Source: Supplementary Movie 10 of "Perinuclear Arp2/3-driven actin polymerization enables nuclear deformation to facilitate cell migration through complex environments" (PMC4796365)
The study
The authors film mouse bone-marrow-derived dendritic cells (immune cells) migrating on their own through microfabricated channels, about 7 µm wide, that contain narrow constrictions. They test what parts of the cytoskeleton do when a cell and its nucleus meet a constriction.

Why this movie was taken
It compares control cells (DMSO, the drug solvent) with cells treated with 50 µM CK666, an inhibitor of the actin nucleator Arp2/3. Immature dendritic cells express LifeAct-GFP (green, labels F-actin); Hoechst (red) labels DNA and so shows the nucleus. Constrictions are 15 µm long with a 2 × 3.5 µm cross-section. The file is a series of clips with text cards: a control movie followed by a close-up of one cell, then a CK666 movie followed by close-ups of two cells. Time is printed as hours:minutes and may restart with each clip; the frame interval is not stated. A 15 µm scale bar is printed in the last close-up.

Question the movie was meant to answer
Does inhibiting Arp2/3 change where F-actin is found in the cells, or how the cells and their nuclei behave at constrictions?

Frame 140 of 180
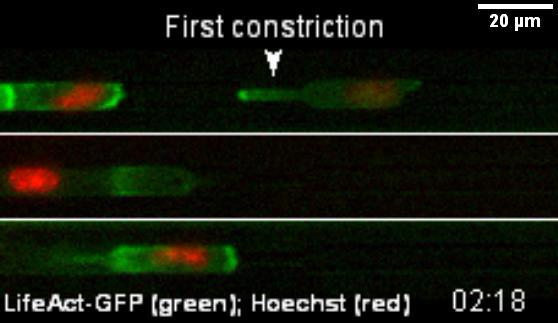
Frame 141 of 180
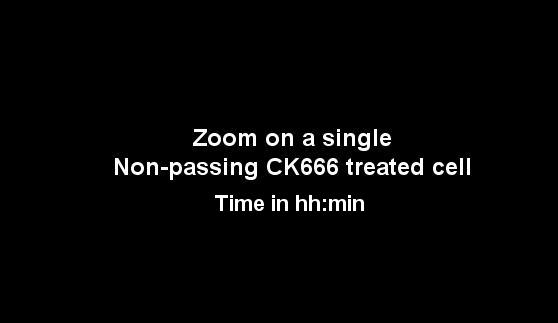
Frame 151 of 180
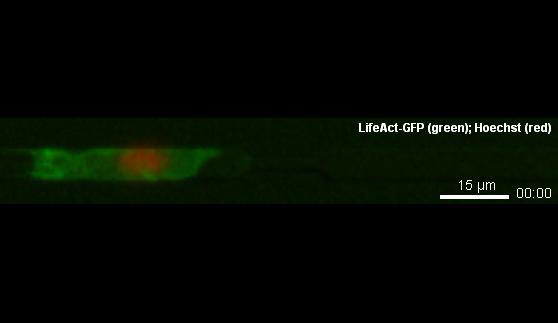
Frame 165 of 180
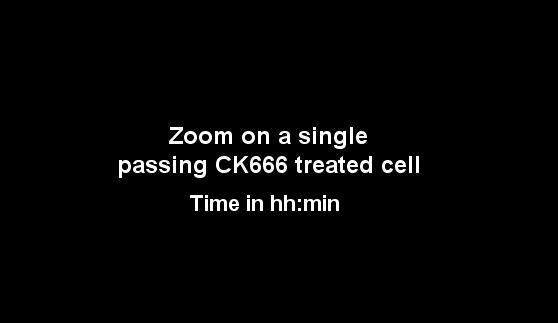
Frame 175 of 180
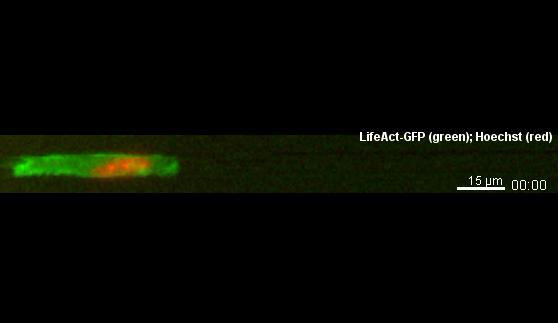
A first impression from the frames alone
F-actin cap switches ends before the nucleus recoils. Seen: the nuclear strand still spans nearly the whole gap (frame 159) while F-actin is already strong at the far end of the front lobe. The strand shortens only one frame later. In the second upper cell the F-actin cap also changes ends (frames 128-139) before its nucleus leaves the mouth (frame 140). Inference: a cell with its nucleus almost through may fail because its front becomes a rear, so part of the CK666 defect could be loss of polarity and not only loss of squeezing force. A stalled nucleus could equally trigger the switch.

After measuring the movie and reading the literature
Actin cap forms as cell backs out
When an immune cell fails to get through a narrow gap, a bright actin cap often appears at its far end as it backs out, but the cap clearly comes before the nucleus springs back in only 3 of 12 measured retreats and is seen without the drug too.

A migrating dendritic cell keeps a contractile, actin-rich rear and pushes a softer front through a gap. The reader saw strong F-actin at the far end of the front lobe before a threaded nucleus sprang back, and suggested that loss of polarity contributes to the CK666 defect.

What speaks against that comes first. No test here can separate cause from consequence: sampling is 2 min, myosin is not imaged with actin, and no reversal rates are available. In the bottom CK666 channel, whose nucleus repeatedly enters, cap and nuclear recoil occur in the same interval in 3 of 4 recoils. In the middle CK666 cell the cap peaks after retreat has begun in 3 of 3 reversals, with the nucleus never entering. A control cell with a bright, briefly retracting front then passes, and an untreated Movie 4 cell with a cap later re-advances its nucleus. Overall the cap clearly precedes nuclear retreat in 3 of 12 retreats, weakly in 1, inseparably in 5 and not in 3.

The cited cells do show it. In the close-up, far-end signal rises from about 53 to 94 between frames 158 and 159 while the strand tip stays near x=311-313; the tip falls to 278 at frame 160. The front edge already retracts about 3 µm as the cap appears. In the second cell the ends change about 16 min before retreat, but by alternate-frame pulses and with the nucleus at the mouth. One untreated Movie 4 cell, with its nucleus spanning a narrower gap, has a cap at every sampled frame while the nucleus mostly advances, then recoils.

The best account is that the cap belongs to the conversion of the front lobe into a retracting rear as a cell backs out. What is seen is the cap, the shortening and their timing. That the lobe contracts with myosin, and that stalling provokes it, are inferred. The cap is present in untreated retreats too (3 of 3 scored), so nothing here ties it to Arp2/3 inhibition.

The source paper prints this cell in Supplementary Fig. 9C and repeated capped back-outs under latrunculin in Supplementary Fig. 8C. It argues from time in the constriction and nuclear entry that extra changes of direction do not explain low passage, and ArpC4 knockdown lowers passage only in narrow gaps. The nearest other opened paper, PMC7265309, links protrusion retraction in dendritic cells to microtubule loss and actomyosin. What is left is a modest timing note in two threaded cells, worth imaging at 5-10 s.

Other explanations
1. Nuclear stalling triggers the switch in engaged cells: 45%, may coexist with the best reading. For: Movie 4 and close-up cells stall or slow first. Against as sole cause: 3 of 3 reversals in the middle CK666 cell without nuclear entry.
2. CK666 specifically destabilises polarity and so causes failure (first reader's inference): 10%. Against: caps in 3 of 3 untreated retreats scored; the paper reports unchanged nuclear entry, much longer non-passage time (163.4 against 36.7 min), ArpC4 knockdown failing only below 3 µm, and rescue by lamin A/C reduction. For: repeated reversals in the CK666 clip, but it is a selected clip and no rate was compared.
3. Passive compaction of F-actin as the lobe shrinks: 25%. For: simultaneous timing in 3 of 4 bottom-cell recoils and cap peaking after retraction starts in 3 of 3 middle-cell events. Against: in the close-up lobe green rises 75 to 85 thousand while it shortens (158-159), localised at the far edge.
4. Elastic nuclear recoil pulls the lobe back: 10% for the close-up (front moved about 3 µm, tip 0.4-1.3 µm); not excluded for the simultaneous bottom-cell recoils.
5. Artefact of display, focus or compression: 2%; the same cell is printed in Supplementary Fig. 9C.

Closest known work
PMC4796365 (source, opened): same cell pictured. Left as new: only the measured timing of far-end cap, front retraction and nuclear recoil, which is mixed (3 of 12 clearly before).
PMC7265309 (opened, keyword passages): nearest opened paper besides the source. In dendritic cells microtubule depolymerisation in protrusions goes with actomyosin retraction through Lfc and RhoA, in stably polarised and repolarising cells; persistence in straight channels and constriction passing times were measured. Same: retraction of a protrusion by a front-to-rear change. Differs: no Arp2/3 inhibition or recoil of a threaded nucleus in the passages read.
PMC8595366 (search abstract only): reversal of HL60 cells in straight channels by optogenetics.
PMC7850500 (search abstract only): excitable actin waves giving amoeboid direction changes.
Actin waves in immature dendritic cells: memory only, not retrieved, a lead.

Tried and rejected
Lowest red threshold gave a strand tip at 377 in frame 159: rejected as chroma bleed. First segmentation of the top second cell merged or lost edges: replaced by a check. In a check, front values capped at x=429 (control zoom), all CK666-passing zoom values, and rear values of control channel 2 (debris) are unused, so the passing CK666 cell is not scored. A fixed order of cap then recoil was rejected as a general rule after a check. CK666-specific polarity loss was rejected as leading explanation. The first cell in the top CK666 channel was not scored because it overlaps a neighbour. My first version overstated Movie 4 (two cells with the order); only one is clear.

